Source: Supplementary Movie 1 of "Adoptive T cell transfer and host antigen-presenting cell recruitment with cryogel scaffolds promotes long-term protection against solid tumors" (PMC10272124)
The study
The authors make injectable, macroporous cryogels that carry T cells and immune factors, place them next to tumors in mice, and test how the delivered T cells and the host immune cells respond.

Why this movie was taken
It is one of two movies from an in vitro motility assay on the scaffold material. Mouse T cells were labelled with CellTracker Deep Red and loaded into pre-formed cryogels made either of alginate only or of alginate plus type I collagen, which supplies adhesion ligands. The caption does not say which gel this movie shows, so that is unsure. It is a single greyscale panel that looks like transmitted light; no separate dye colour is seen in the frames supplied. The methods give 20x magnification and one image every 60 s for 2 h, but the file has only about 44 distinct frames, so its exact time span is unsure. No clock or scale bar is printed, and no structures are labelled.

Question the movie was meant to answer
Do T cells move within this cryogel, and if so, how fast and how far?

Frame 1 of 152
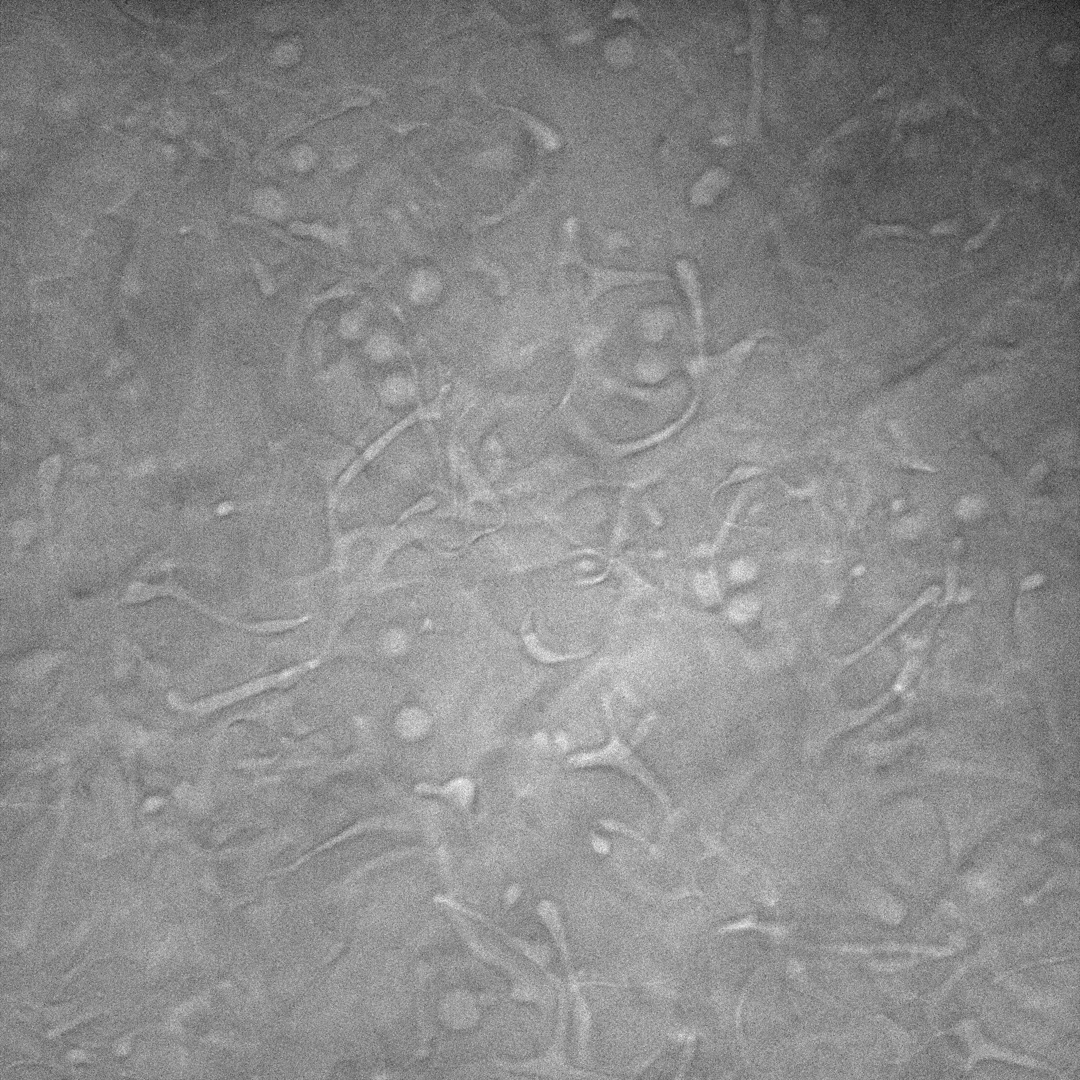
Mouse T cells have been loaded into a cryogel, a hydrogel sponge in which ice crystals template large pores during freezing and leave thin walls of dense polymer between them. The curved and branching refractile ridges are probably those walls cut by the focal plane, and the roundish bodies of fairly uniform size are most likely the T cells. Several share a pore, such as the pair enclosed by a curved wall above the centre and the close group of three to its lower right, so the pores are wide enough to admit whole cells.

In other 3D matrices, T cells crawl in an amoeboid way: actin pushes out the leading edge while myosin II squeezes the rear. They can do this with little adhesion if confined, but in pores wider than the cell they need a wall to grip. Alginate offers T cells almost no integrin ligand, whereas collagen supplies some, so the assay asks whether this scaffold gives enough traction.

Most recognisable cells are now rounded, without a clear front and tail, which suggests rest or weak attachment. A single frame cannot show motility, and some small or club-shaped bodies could be either polarised cells or wall fragments; displacement against the fixed walls will help separate them.

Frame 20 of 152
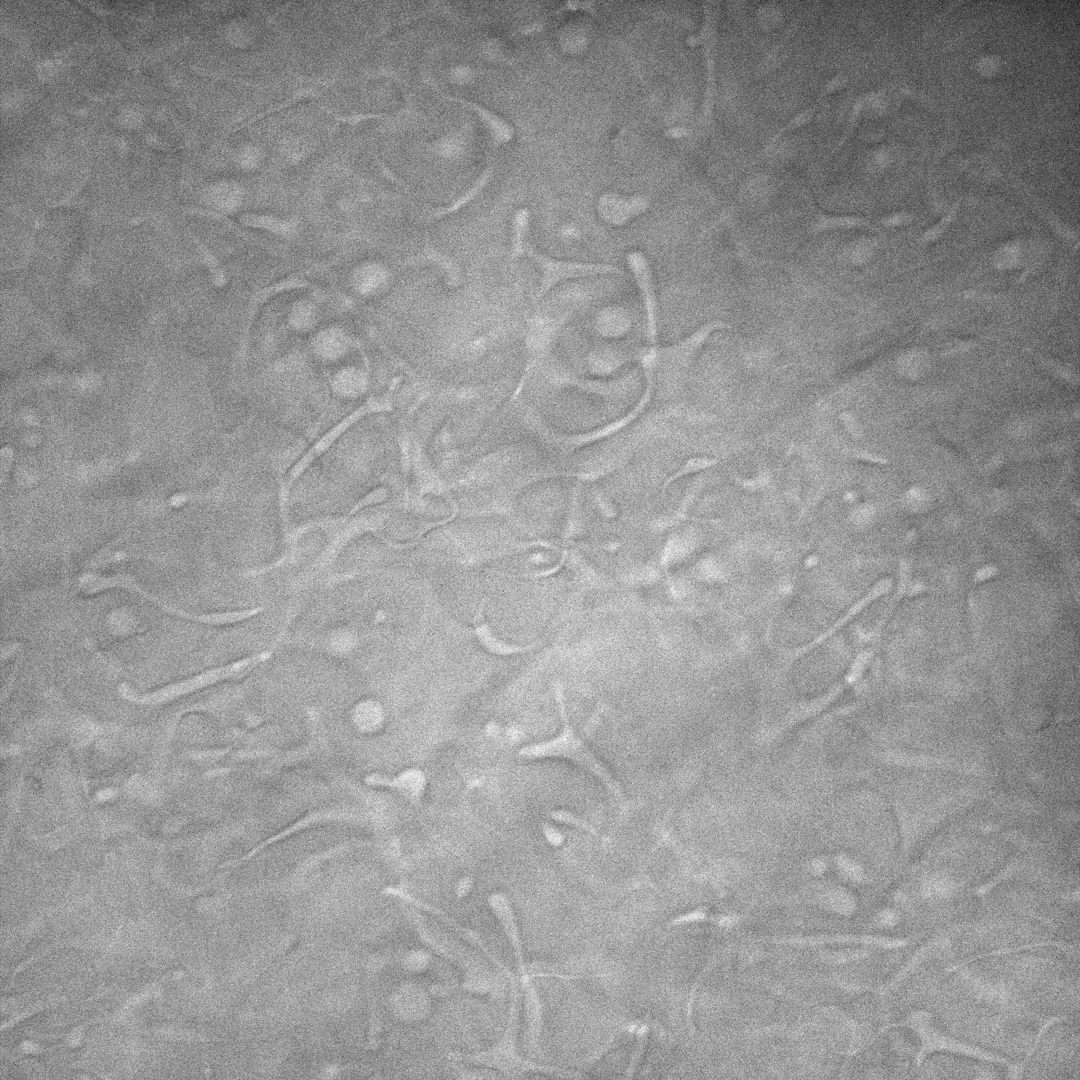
A minority of T cells are now moving under their own power while others stay put. The whole scaffold slides sideways together, so only displacement against the walls counts. By that measure, the single cell above the curved wall crawls steadily about one to one and a half cell diameters and becomes two-lobed, with a narrower lobe behind its broad leading part. That shape suggests a pushing front and a contracted rear, as in amoeboid T cells. The walled pair and the trio in the pore to their left barely shift, which argues against fluid flow sweeping cells along.

The group of three I pointed out lower right of centre loosens: two members lose their round outlines and become irregular, probably deforming against each other or the nearby walls. Elsewhere, round cells appear where none was visible, including one beside the branched wall near the left edge. They probably climbed into the focal plane through connected pores, although a small focus change could contribute. Movement alone does not reveal whether collagen is present.

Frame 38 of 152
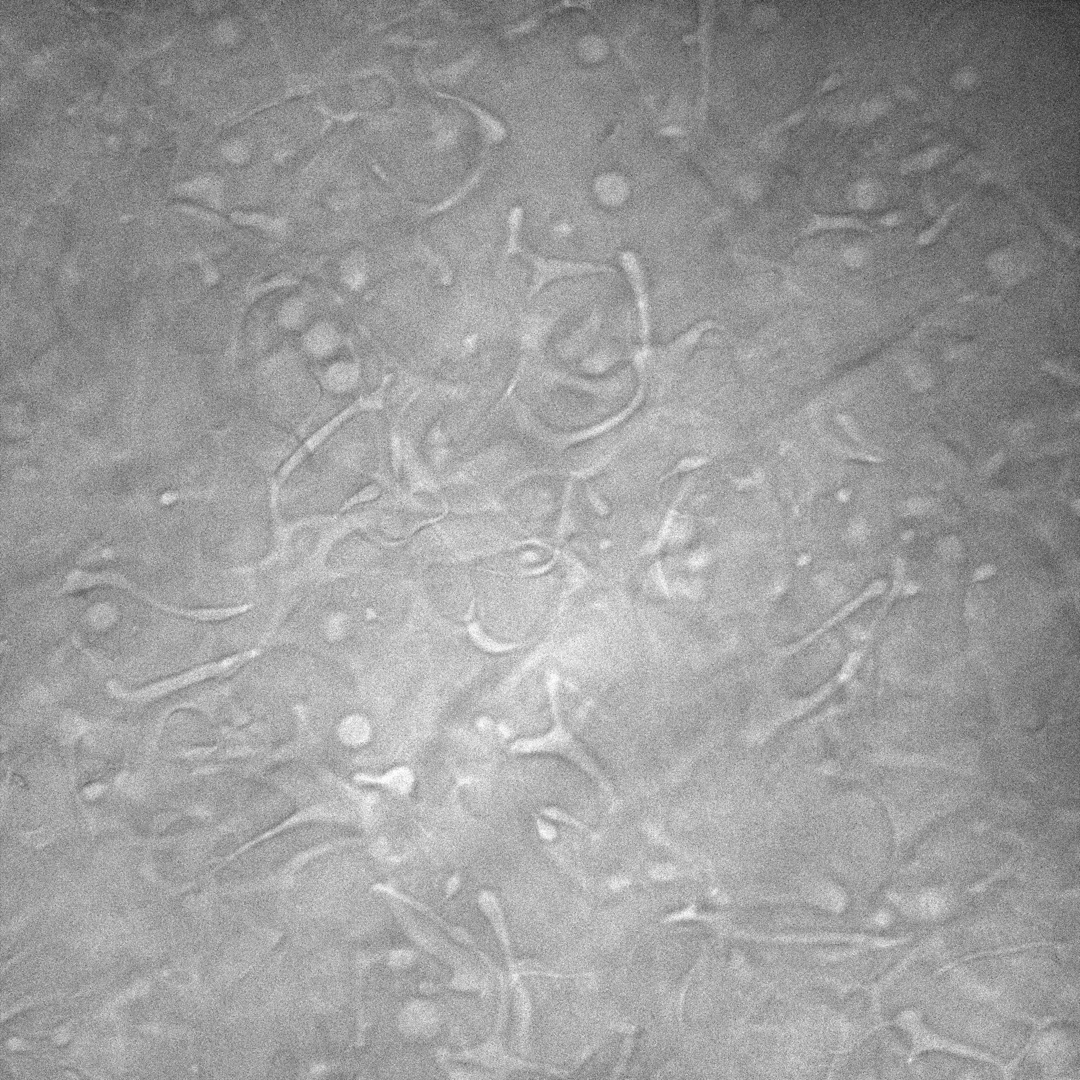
Several T cells switch between deformed and rounded states, so shape activity and net travel are not the same here. The cluster below and to the right of the walled pair resolves into about four rounded cells, then packs together and becomes irregular again. Its loosening therefore did not last; the cells are probably pushing and retracting against each other and nearby walls.

The two-lobed cell above the curved wall stops advancing, sends out a third lobe, drifts back about half a diameter away from the wall and then rounds up. Competing protrusions probably cost it its single front, and it pauses, though an end-on view could also look round. The walled pair also loses its round outlines, by deforming or leaving focus, while the neighbouring trio stays put. A round cell just above the trio, at rest until now, begins to change shape late in the interval, so rest here need not mean a dead cell.

Irregular bodies, probably T cells, appear below the star-shaped wall. The bright club-shaped body keeps its form and tracks the scaffold, so it is more likely polymer than a polarised cell.

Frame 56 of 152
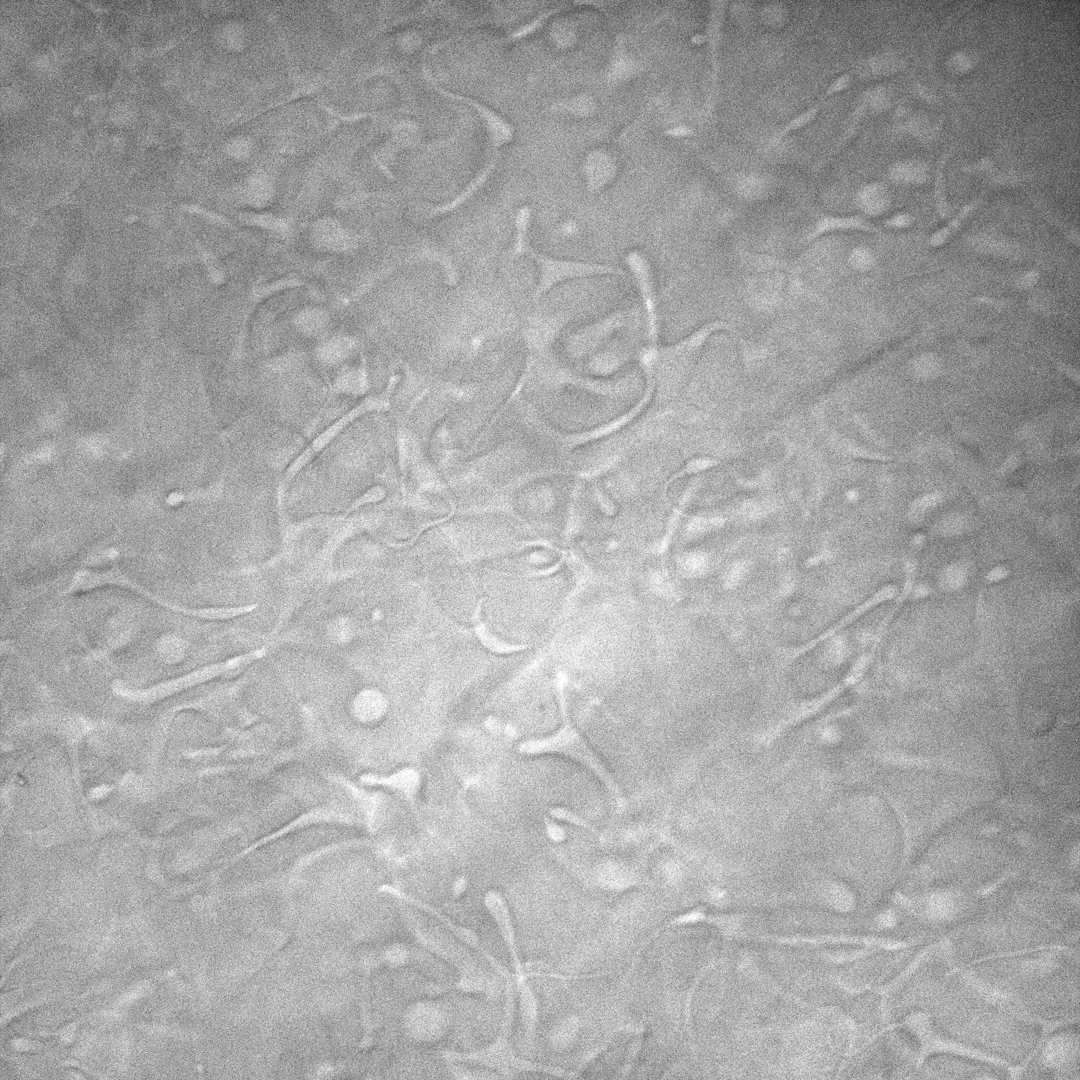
T cells alternate between pausing and crawling, and two cells now leave a resting state. The cell above the curved wall sits round at first, then elongates and becomes a teardrop, moving about one cell diameter relative to the scaffold, away from the curved wall. Its narrow end trails, as expected if actin drives a broad front and myosin II retracts the rear. The earlier rounding was therefore a pause rather than loss of motility. The round cell above the trio stretches out, travels more than one and a half diameters away from the trio, pauses, and is elongating again at the end, while the trio itself keeps its place.

The isolated round cell above the club-shaped polymer shifts most of a diameter without visible polarity. That could be weak crawling, motion along the viewing axis or passive drift, although other round cells hold their positions.

Near the left edge, a cell leaves its place beside the branched wall and one appears about two diameters farther along the gap, probably the same cell. The cluster right of centre spreads into separate irregular bodies, and more cells appear in the pore to its right. Nearby walls stay comparably sharp, favouring cell movement into view over refocusing.

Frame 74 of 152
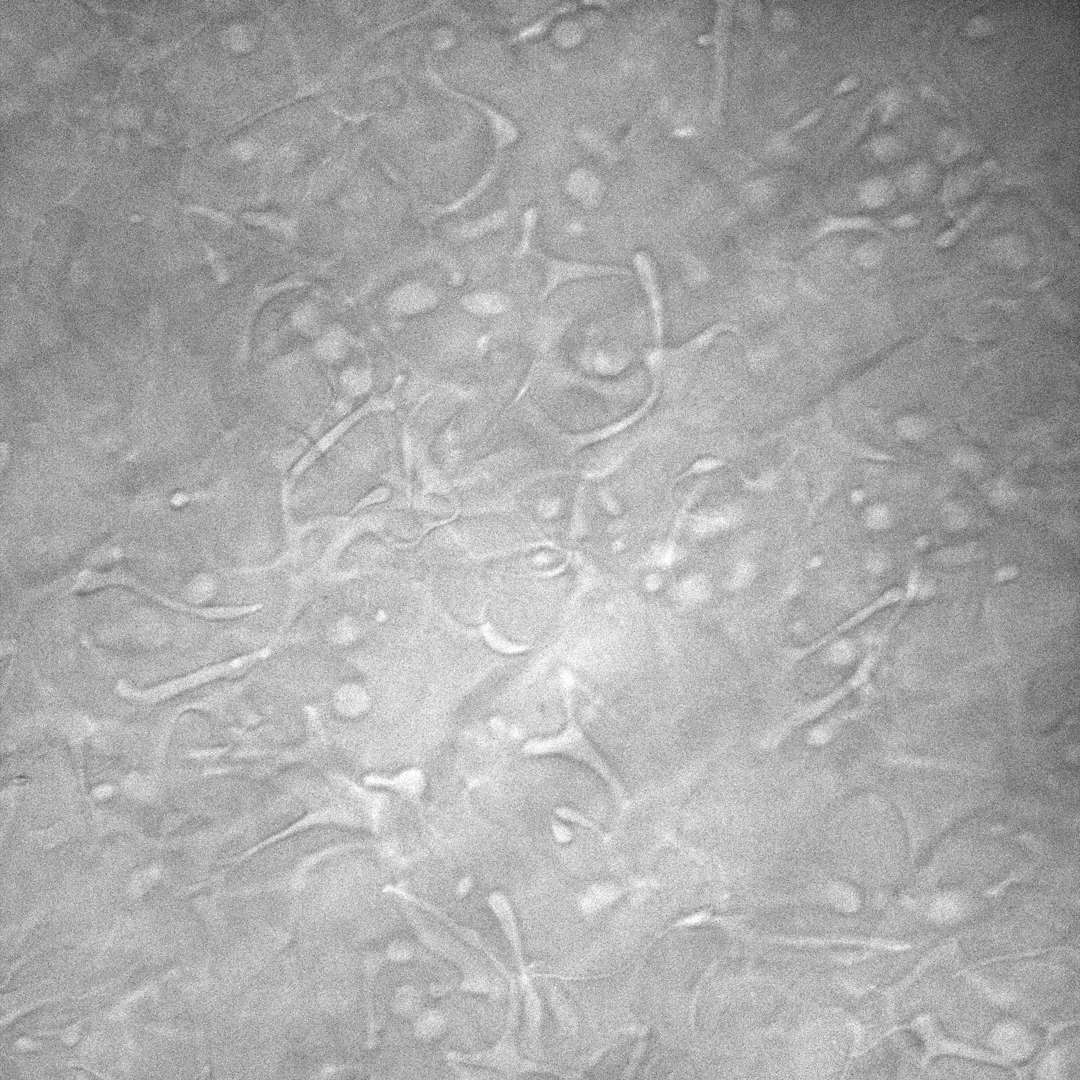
T cells keep redistributing through connected pores, and some gather where walls lie close together. In the pore by the upper-right walls, about three recognisable cells become five or six, with newcomers accumulating gradually from mid-interval. Nearby walls stay about as sharp, so these are probably cells climbing into focus and pausing, perhaps where several surfaces offer grip; local attraction is possible but untested.

The once-resting cell above the trio makes the longest run so far. It turns back, covers nearly three diameters in two successive images and slips past a thin wall into the gap between the trio and the walled pair, where it becomes elongated. A second elongated cell then appears in the gap and shifts toward the walled pair. The trio stays nearby throughout, making bulk flow a poor explanation.

The cell above the curved wall changes direction: it turns back toward the wall, briefly reverses, then returns, alternating between teardrop and lobed forms before rounding. Its net gain is under one diameter, so its polarity is probably unstable and its path poorly persistent. The isolated round cell above the club-shaped polymer moves over half a diameter while the scaffold is almost still. It shows no clear polarity, so passive drift and weak crawling both remain possible.

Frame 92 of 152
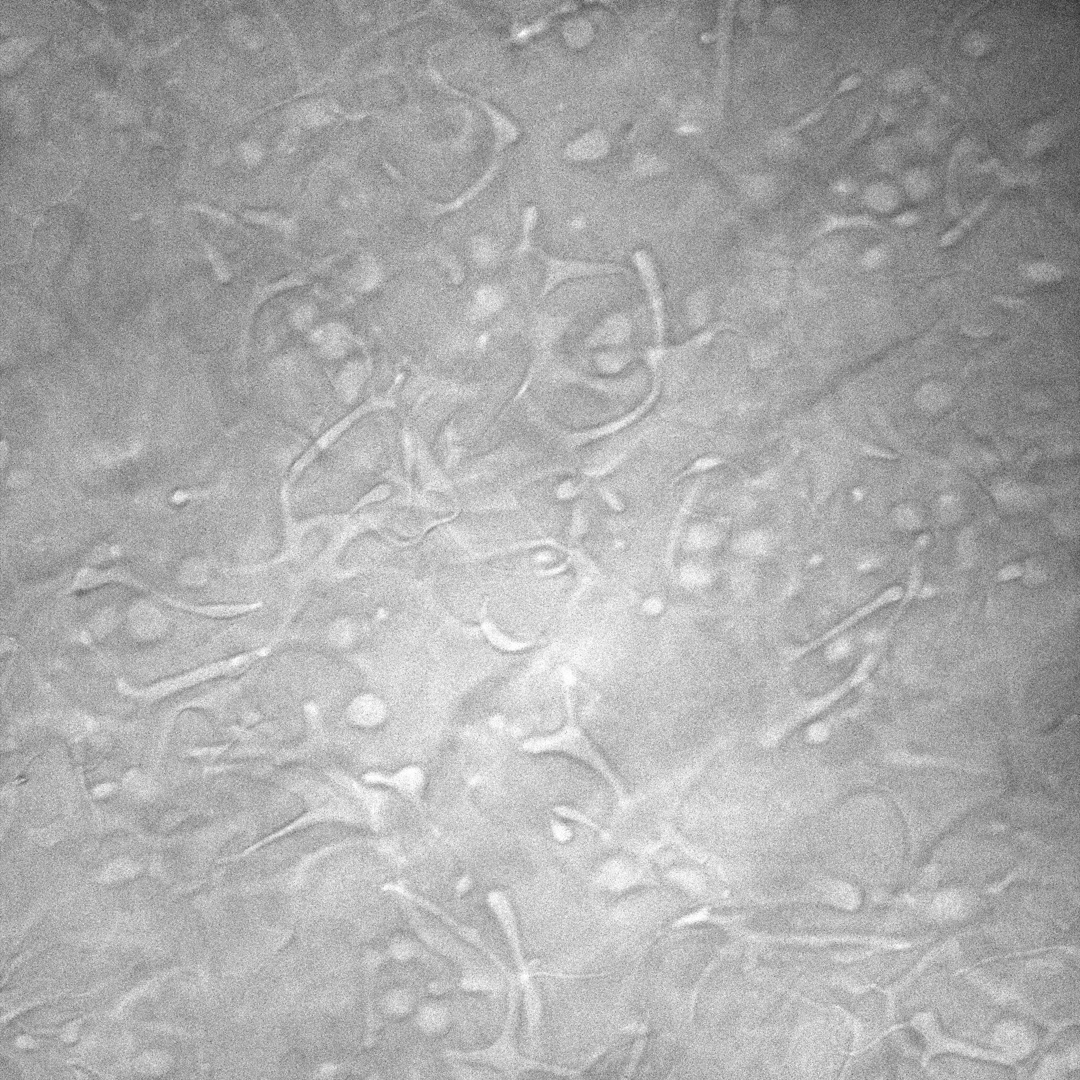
The T cells keep crawling and pausing, and the scaffold now stays still, so displacement reads almost directly as cell movement. The cell above the curved wall repolarises from round to teardrop to elongated and moves about one diameter away from that wall, undoing its last return. This back-and-forth supports low persistence, probably because its actin front is repeatedly lost and rebuilt. The cell that had crossed into the gap also doubles back, returning to its old resting place above the trio, where it stays.

The isolated round cell above the club-shaped polymer shifts about half a diameter. Scaffold sliding cannot explain this, though passive drift or weak crawling still can.

The cluster right of centre stays irregular, then resolves into three rounded cells, and the walled pair again shows two bodies, so both groups remain in their pores. In the upper-right pore, one cell on the far side disappears from beside the wall while a smaller one arrives on the near side, leaving about five. The gathering therefore persists while its members exchange, which fits cells lingering there better than a fixed clump. Below the star-shaped wall, one irregular cell shifts toward the thin struts and another comes into view beside it, probably using them for grip.

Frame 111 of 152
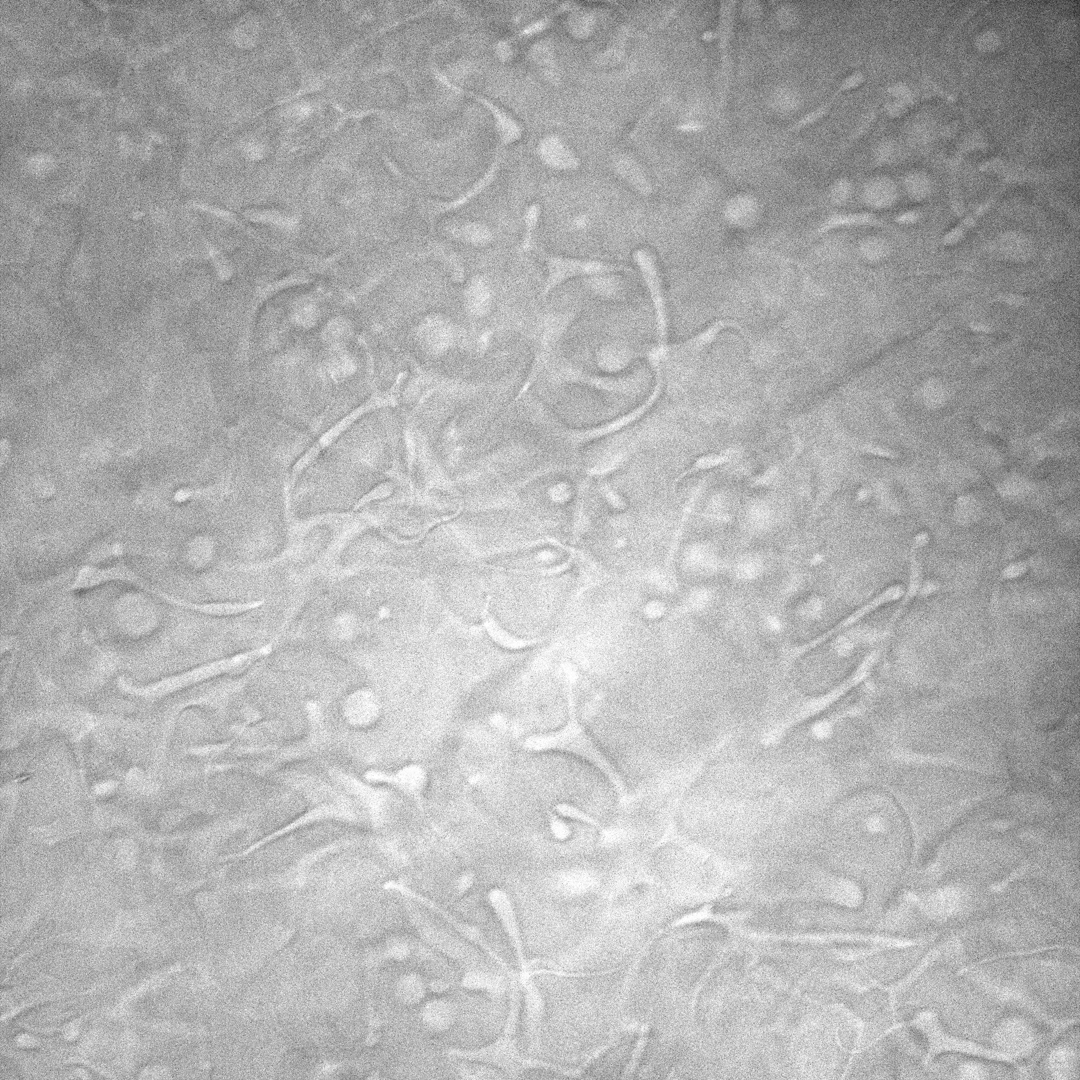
The T cells differ in mobility even inside the same pore, and the walled pair shows it best. Its upper member leaves and travels gradually more than one cell diameter to the strut across the top of the pore, while the lower one stays round in place. Flow should have carried both, so this was probably active crawling.

The cell above the curved wall turns and moves about one diameter sideways, toward the neighbouring hooked wall. Most of that shift comes early; it then rounds, drifts slightly back and becomes pear-shaped, fitting bursts of actin-driven motion with poor persistence.

In the open space to its right, one round cell sharpens into view and then stays almost fixed, while an elongated cell passes it. That elongated cell, probably the same one throughout, covers about two and a half diameters in two successive images, among the fastest crawling seen here. A cell above the trio also leaves its resting place again and moves over two diameters into the gap toward the walled pair. Below the star-shaped wall, the irregular cell drifts away from the thin struts and blurs, so any grip there was brief.

The isolated round cell above the club-shaped polymer ends almost where it began, wandering by about a third of a diameter in between, consistent with weak attachment or rest.

